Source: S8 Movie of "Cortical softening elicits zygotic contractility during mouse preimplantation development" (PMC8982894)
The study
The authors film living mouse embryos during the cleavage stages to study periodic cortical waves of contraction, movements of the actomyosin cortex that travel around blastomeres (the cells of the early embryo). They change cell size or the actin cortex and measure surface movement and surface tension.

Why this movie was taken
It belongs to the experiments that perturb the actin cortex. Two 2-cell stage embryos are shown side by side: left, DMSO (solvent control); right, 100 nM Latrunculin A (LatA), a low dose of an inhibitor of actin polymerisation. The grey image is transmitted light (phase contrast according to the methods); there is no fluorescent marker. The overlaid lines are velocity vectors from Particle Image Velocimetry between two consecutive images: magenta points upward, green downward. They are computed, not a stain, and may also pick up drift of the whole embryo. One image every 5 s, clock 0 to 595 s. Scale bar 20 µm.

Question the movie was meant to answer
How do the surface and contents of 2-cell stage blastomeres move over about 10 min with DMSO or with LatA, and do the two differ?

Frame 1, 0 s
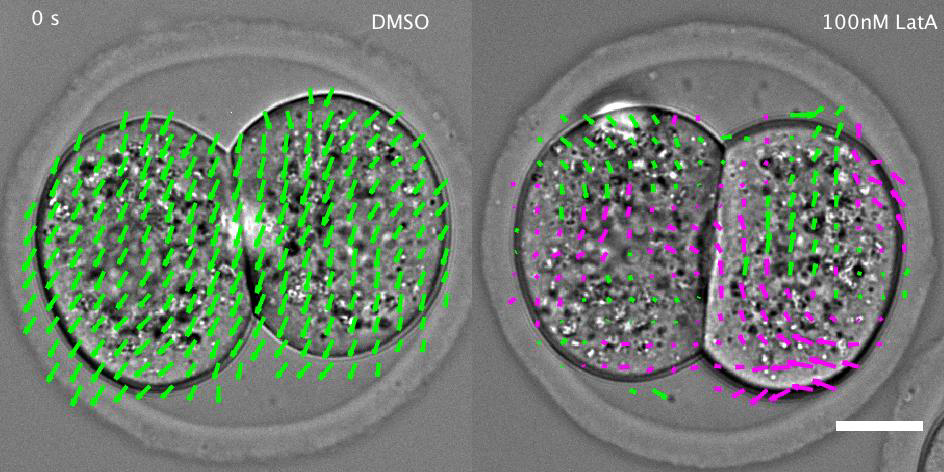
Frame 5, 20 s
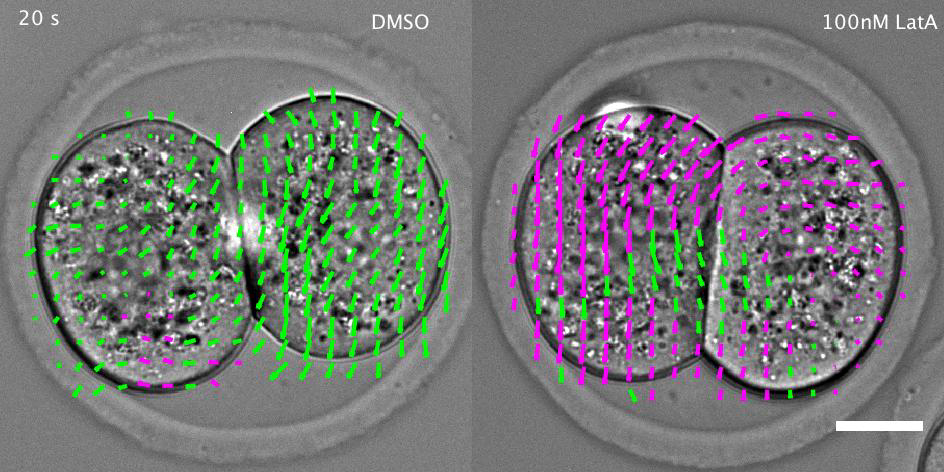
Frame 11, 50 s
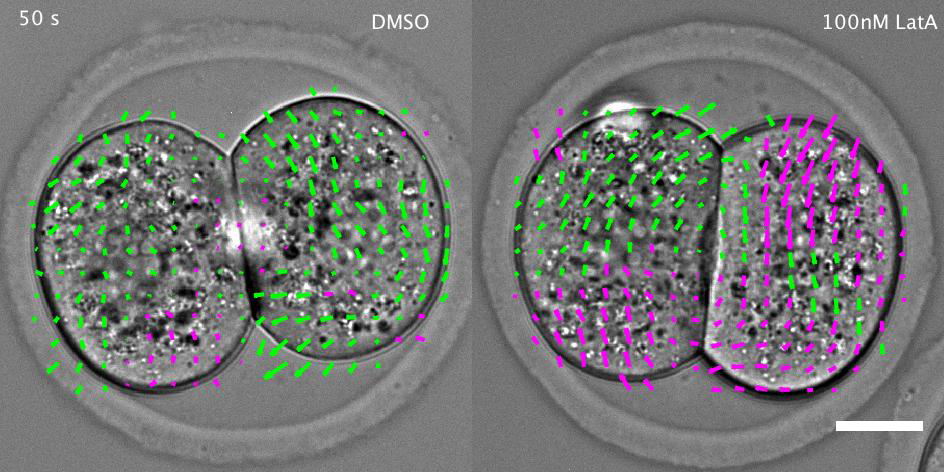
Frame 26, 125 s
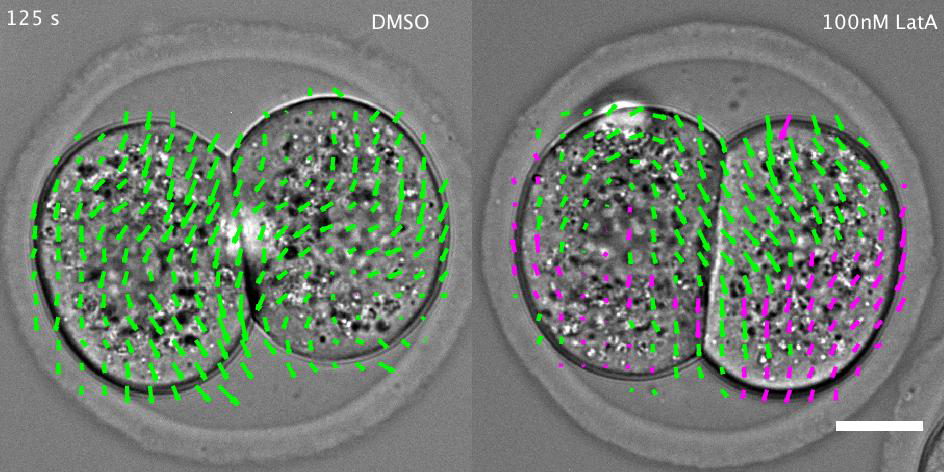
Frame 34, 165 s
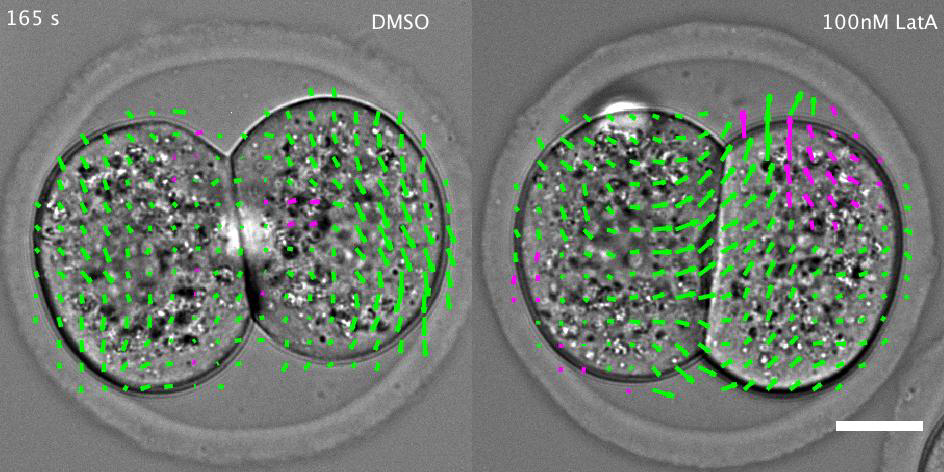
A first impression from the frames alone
Low-dose actin inhibition goes with the appearance of pulsatile deformation, perhaps an onset rather than a graded gain. Seen: after allowing for drift of the zona, both LatA cells repeatedly lengthen and shorten by about 1-2% and swing along the contact about twice as far as the DMSO cells, which show mostly small shifts and rolls. Established: Latrunculin A lowers actin polymerisation, so a simple view predicts weaker contraction. Inference: 2-cell blastomeres may already contain an oscillator that a stiff cortex keeps below visible deformation, and softening would carry the cell past a threshold. The nearly quiet DMSO pair beside two active LatA cells suits a threshold, but so does ordinary variation: an untreated embryo from the same study deforms by 0.2-0.4%, and this DMSO embryo may be a quiet one.

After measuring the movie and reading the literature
Actin-softened two-cell embryos pulse more than control
In this one pair of two-cell mouse embryos, both cells given a low dose of an actin inhibitor change shape rhythmically and about two to two-and-a-half times more than the control cells, an effect the source paper already reports in 27 embryos per group; whether it is an abrupt onset or a graded gain cannot be told from this film.

Does low-dose actin inhibition switch on pulsing in 2-cell mouse blastomeres, or enlarge pulsing already there? This film shows that the treated pair moves more; it cannot decide between the two.

Tests that failed or could not be run come first. My first report claimed a weak rhythm in the control pair. With a null that keeps the correlation between signals, and using only strain, shear and rotation, which are free of drift correction, the control rhythm disappears (p=0.47; 0 of 2 cells). Small rhythms could be missed: LatA motion scaled to 0.2 gives a score as low as the control in 15 of 40 simulations, but scaled to 0.3 in 0 of 40. No embryo was filmed before and after LatA, there is one dose, and no tension, depth or myosin signal.

What is seen is solid for this pair. Both LatA cells change pole-to-pole length over about 2% (5th-95th percentile) against 0.5-0.9% in both DMSO cells. Cytoplasm tracking gives 2.4-fold more strain and 2.6-fold more swing along the contact, in both halves of the film. LatA strain is rhythmic (pair p=0.024; 2 of 2 cells), though periods differ between cells (118 and 74 s). The drawn vectors hide this difference: they cover equal areas in both panels.

LatA is not needed for a 2-cell embryo to oscillate. The untreated one in S1 has a rhythm near 148 s (2 of 2 cells), while the zygote has none and the 4-cell embryo a strong one, so the method separates known cases. This DMSO embryo may therefore simply be a quiet one.

The drug effect itself rests on the paper: oscillation in 14 of 27 DMSO and 25 of 27 LatA embryos, mean period 138 vs 93 s, median tension 535 vs 69 pN/µm (Fig 4). The authors already propose that high tension keeps contractility from showing. Observation and main idea are thus in the source.

Onset versus gain stays open. The paper's yes/no score cuts a continuous distribution, and the period changes too, which leans to gain; the arrhythmic control here leans to onset. An excitable-cortex model permits sharp transitions.

Rolling contributes, since LatA cells rotate more, but the rhythm is clearer in strain than in translation, which rigid rocking does not readily give. That softening is the cause, and that these movements are contractile, are inferences here.

Conclusion: a real contrast in one pair of embryos, already reported and plotted at population level. Low interest.

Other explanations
1. Abrupt onset at a threshold, about 30%. For: DMSO pair arrhythmic by the corrected test (0 of 2 cells); detected fraction 52 to 93%. Against: unsoftened 2-cell embryos oscillate (S1 2 of 2 cells; 14/27 DMSO); no gap in the score distribution; unmasking of an unchanged oscillator does not predict a shorter period.
2. Ordinary variation between two embryos, about 15% as sole cause in this film. For: one embryo each; the paper classes 13/27 DMSO embryos as not oscillating (14 oscillating, S7 Table; Fig 4F prints 12), so this may be a quiet one; the untreated S1 2-cell embryo moves more (0.0076 vs 0.0059 µm/s) and has a rhythm. Against: LatA exceeds both, and the population differs.
3. Rolling or rocking, about 10% as main cause. For: LatA cells rotate and swing more; one focal plane; the two strains are clearly opposed only in the right LatA cell (-0.53), not the left (-0.12). Against: rhythm is clearer in strain (p=0.019) than in translation (p=0.19), and pole-to-pole length changes.
4. Drift, overlay or masking artefact, under 5%. Strain does not depend on zona subtraction; masked and clean tracking of the S1 2-cell embryo correlate 0.87 and 0.95.

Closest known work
PMC8982894 (source, opened in passages): nearest; same effect, same hidden-contractility idea, 27 embryos per group. Left as new: only strain amplitudes for one pair of embryos, and the unanswered gain-versus-onset question.
PMC9000090 (opened in passages): RhoA-actomyosin model with quiescent, excitable, pulsatile and contractile phases; allows a threshold in principle; no mouse, no LatA.
PMC5636809, PMC6264906 (abstracts only): contraction waves and cortex-driven flow in starfish oocytes; no softening in the parts seen.
Starfish jelly removal [35] and fly Fmnl [26] known only as cited in the source; not opened.

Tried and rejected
Withdrawn from my first report: 'the DMSO pair already shows a weak rhythm, so gain not switch'. Drawn-vector FFT still peaks at 120 s in DMSO but includes whole-embryo translation and had no null, so it is not used. First edge tracker lost most windows; first interior run yielded no usable steps. S1 2-cell p<0.001 replaced by p=0.005-0.008. S1 edge RMS (0.083-0.086 µm) is no larger than DMSO's, which speaks against S1 being a stronger mover. S10 edge amplitudes did not separate GFP from Fmnl3.

